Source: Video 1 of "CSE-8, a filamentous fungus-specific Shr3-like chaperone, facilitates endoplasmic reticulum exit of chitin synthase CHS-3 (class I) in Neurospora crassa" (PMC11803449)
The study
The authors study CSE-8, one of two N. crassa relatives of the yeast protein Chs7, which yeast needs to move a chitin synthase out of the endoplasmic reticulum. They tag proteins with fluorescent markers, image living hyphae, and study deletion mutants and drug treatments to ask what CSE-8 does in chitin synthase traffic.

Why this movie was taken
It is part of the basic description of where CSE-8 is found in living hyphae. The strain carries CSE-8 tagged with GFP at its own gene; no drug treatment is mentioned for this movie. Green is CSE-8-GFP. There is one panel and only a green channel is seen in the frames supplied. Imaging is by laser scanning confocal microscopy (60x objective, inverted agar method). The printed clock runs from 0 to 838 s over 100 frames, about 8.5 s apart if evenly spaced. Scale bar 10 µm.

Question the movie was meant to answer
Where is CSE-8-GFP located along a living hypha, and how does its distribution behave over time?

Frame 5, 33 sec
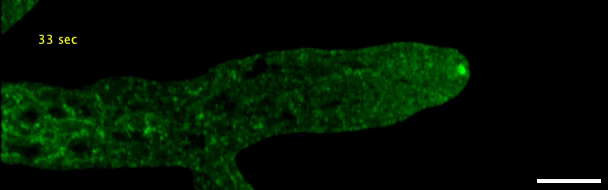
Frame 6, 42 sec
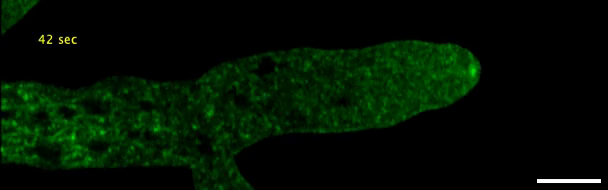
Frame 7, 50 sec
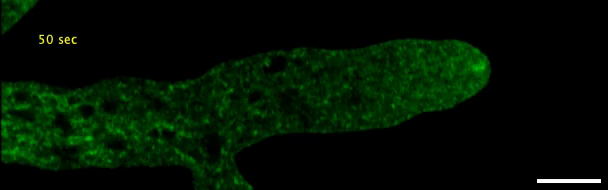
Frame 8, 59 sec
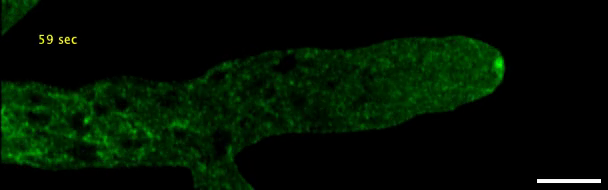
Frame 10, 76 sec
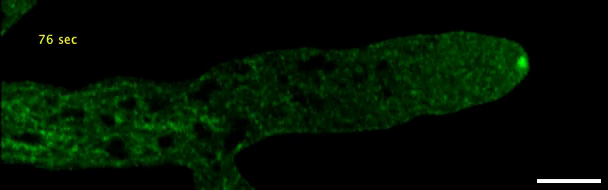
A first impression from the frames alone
The apical CSE-8 body repeatedly loosens and reforms within one or two frames while the tip keeps extending. The body is weak at 42-50, 67 and 110 s and compact at 59, 76 and 118 s. It nearly vanishes at 110 s, yet the apex still advances. A Spitzenkörper is usually expected to persist as a body during steady growth. Inference: CSE-8 may cycle in and out of the vesicle cluster faster than the growth machinery changes, or the whole cluster may pulse. A tip that tilts out of focus is the main alternative, although the hypha just behind stays sharp.

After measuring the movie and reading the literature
Fungal tip cluster dims and returns three times
In one growing Neurospora hypha the bright cluster of a chitin-synthase helper protein at the tip dimmed three times and was back by the next frame each time, and this single-plane movie cannot tell whether the cluster really came apart, as is known for tip vesicles, or slipped out of focus.

What cannot be settled comes first: this is a single optical plane of one hypha with one label, so neither a z-stack nor a second marker of the vesicle cluster is available to say why the tip body dims.

Hyphae of Neurospora extend from a vesicle cluster at the tip, the Spitzenkörper. CSE-8, a chaperone that helps chitin synthase leave the endoplasmic reticulum, is found in its core.

Three dips are real in the pixels. Body contrast falls from about 0.9-1.3 to 0.37, 0.45 and 0.26 at 50, 67 and 110 s, and in 3 of 3 cases it is back to 0.89-1.01 a frame later. Bleaching, flicker and repeated frames do not explain this.

'The tip keeps extending' needs narrowing. The edge advances every frame, but in 2 of 3 dips it lies about 0.45 µm behind the growth curve. In the deepest dip the lag is within noise. Depending on the curve fitted, p runs from 0.013 to 0.062.

'Loosens' also holds in only 2 of 3 dips. There the residue sits about 0.5 µm further from the edge than usual. Blurring and dimming bright frames does not give this in 135 trials, but a section catching only the rear of the cluster does in a fifth of trials. In the deepest dip the body simply vanishes and the outline is blunt, as a missed apex would look. Lost signal is not detected elsewhere in the dome. A plane 1.1-1.5 µm off axis could produce both dimming and lag. The first reader's point that the hypha behind stays sharp does not exclude that, because a wide tube looks almost the same 1 µm off centre (inference). I put real pulsing at 47% and focus at 46%: effectively undecided. The dips may also have different causes.

The paper does not report it. Every still of an untreated tip that I opened has a compact body, and its FRAP plots would average pulses away. Video 2 keeps its body in 61 of 61 frames, in a slower tip on another microscope.

Pulsing of tip vesicles is known. The nearest paper opened, PMC12704382, shows it for a Botrytis chitin synthase with a z control and cites a 17 ± 6 s period in N. crassa, a cycle this movie's 8.5 s sampling cannot resolve. Intermittent Spitzenkörper loss is described in a Neurospora coronin mutant. All that would be new is that CSE-8 joins the cycle. Cycling of CSE-8 apart from the cluster is untested. Fast z-stacks with a second marker would decide.

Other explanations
1. Tip or body leaves the optical section. About 46%. For: an offset of 1.1-1.5 µm would give a 0.25-0.4 µm edge lag and dim the body. The tip returns to the same curve at once. Frame 14 is blunt (fitted radius 7.7 against about 3 µm) and nearly empty. Lateral body shifts of up to 3-4 px occur. Flank sharpness tracks body contrast (Spearman 0.68, p = 0.008, one of five shape tests, about 0.04 corrected). A section catching only the trailing part of the cluster gives a mean set-back of 10.4 px and reaches 11.7 px in 20% of trials, so the set-back does not exclude this. The sharp hypha behind is no defence: a 1.3 µm offset narrows an 11 µm tube by only about 0.3 µm (inference). Against: blur alone does not give the set-back. Flank edges lag in 1 of 3 dips only (-3.1, -0.1, +0.5 px), whereas a simple off-axis section should move tip and flanks together.
2. Both mechanisms in different dips: possible, since frames 7 and 9 differ from frame 14; shared between the two figures above.
3. CSE-8 leaves while the cluster stays (first reader's first idea). About 5%. CSE-8 exchanges fast at the SPK (half-time 11.4 s), but no cluster marker was imaged, so untested.
4. Bleaching, lamp flicker, repeated frames: under 1%.

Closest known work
Nearest opened: PMC12704382. Botrytis class III chitin synthase-GFP at the Spitzenkörper oscillates (7 hyphae, mean period 46 s), with a z-stack control reported to exclude z movement. It cites Takeshita et al. 2017 for N. crassa (17 ± 6 s at 12 µm/min). Same: apical vesicle signal accumulates and disperses during growth. Different: cargo protein, regular period, more hyphae, z control. Left as new: only that the ER-exit chaperone CSE-8 may share this cycle. Takeshita 2017 and López-Franco 1994 (pulsed growth) were not opened; searches did not return Takeshita 2017.
PMC7389182 (opened): review; pulsed elongation and intermittent release of ChsB clusters.
PMC3365027 (opened): the SPK disappears and reappears in N. crassa Δcrn-1 with slower growth and a rounder tip; occasional disappearance also in the coronin-GFP strain.
PMC3265482 (opened): polarisome; no such pulsing in the passages returned.
PMC10522335 (not opened): oscillatory growth before hyphal fusion.

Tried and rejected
Bleaching, lamp flicker, repeated frames: rejected. Redistribution into the dome: cap sums had hinted at partial compensation (rest of cap against body, Spearman -0.52, p = 0.07) but the mask area varied; area-independent means do not confirm it. Threshold bias in tip position: the edge result is unchanged at 0.25, 0.4 and 0.6 of dome brightness; that version gives -4.0, -2.6 and -0.6 px for frames 7, 9, 14. Simple dimming or blur as the cause of the set-back: rejected for frames 7 and 9; a tail-only section is not rejected. Local lag against local contrast: Pearson 0.69, Spearman 0.38, p = 0.18. Tip curvature and three width measures showed no significant link with contrast. Edge width along the tube: inconsistent, not used. I had seen intensity and tip position together in a check before fixing the dim set, so the lag test is not blind.

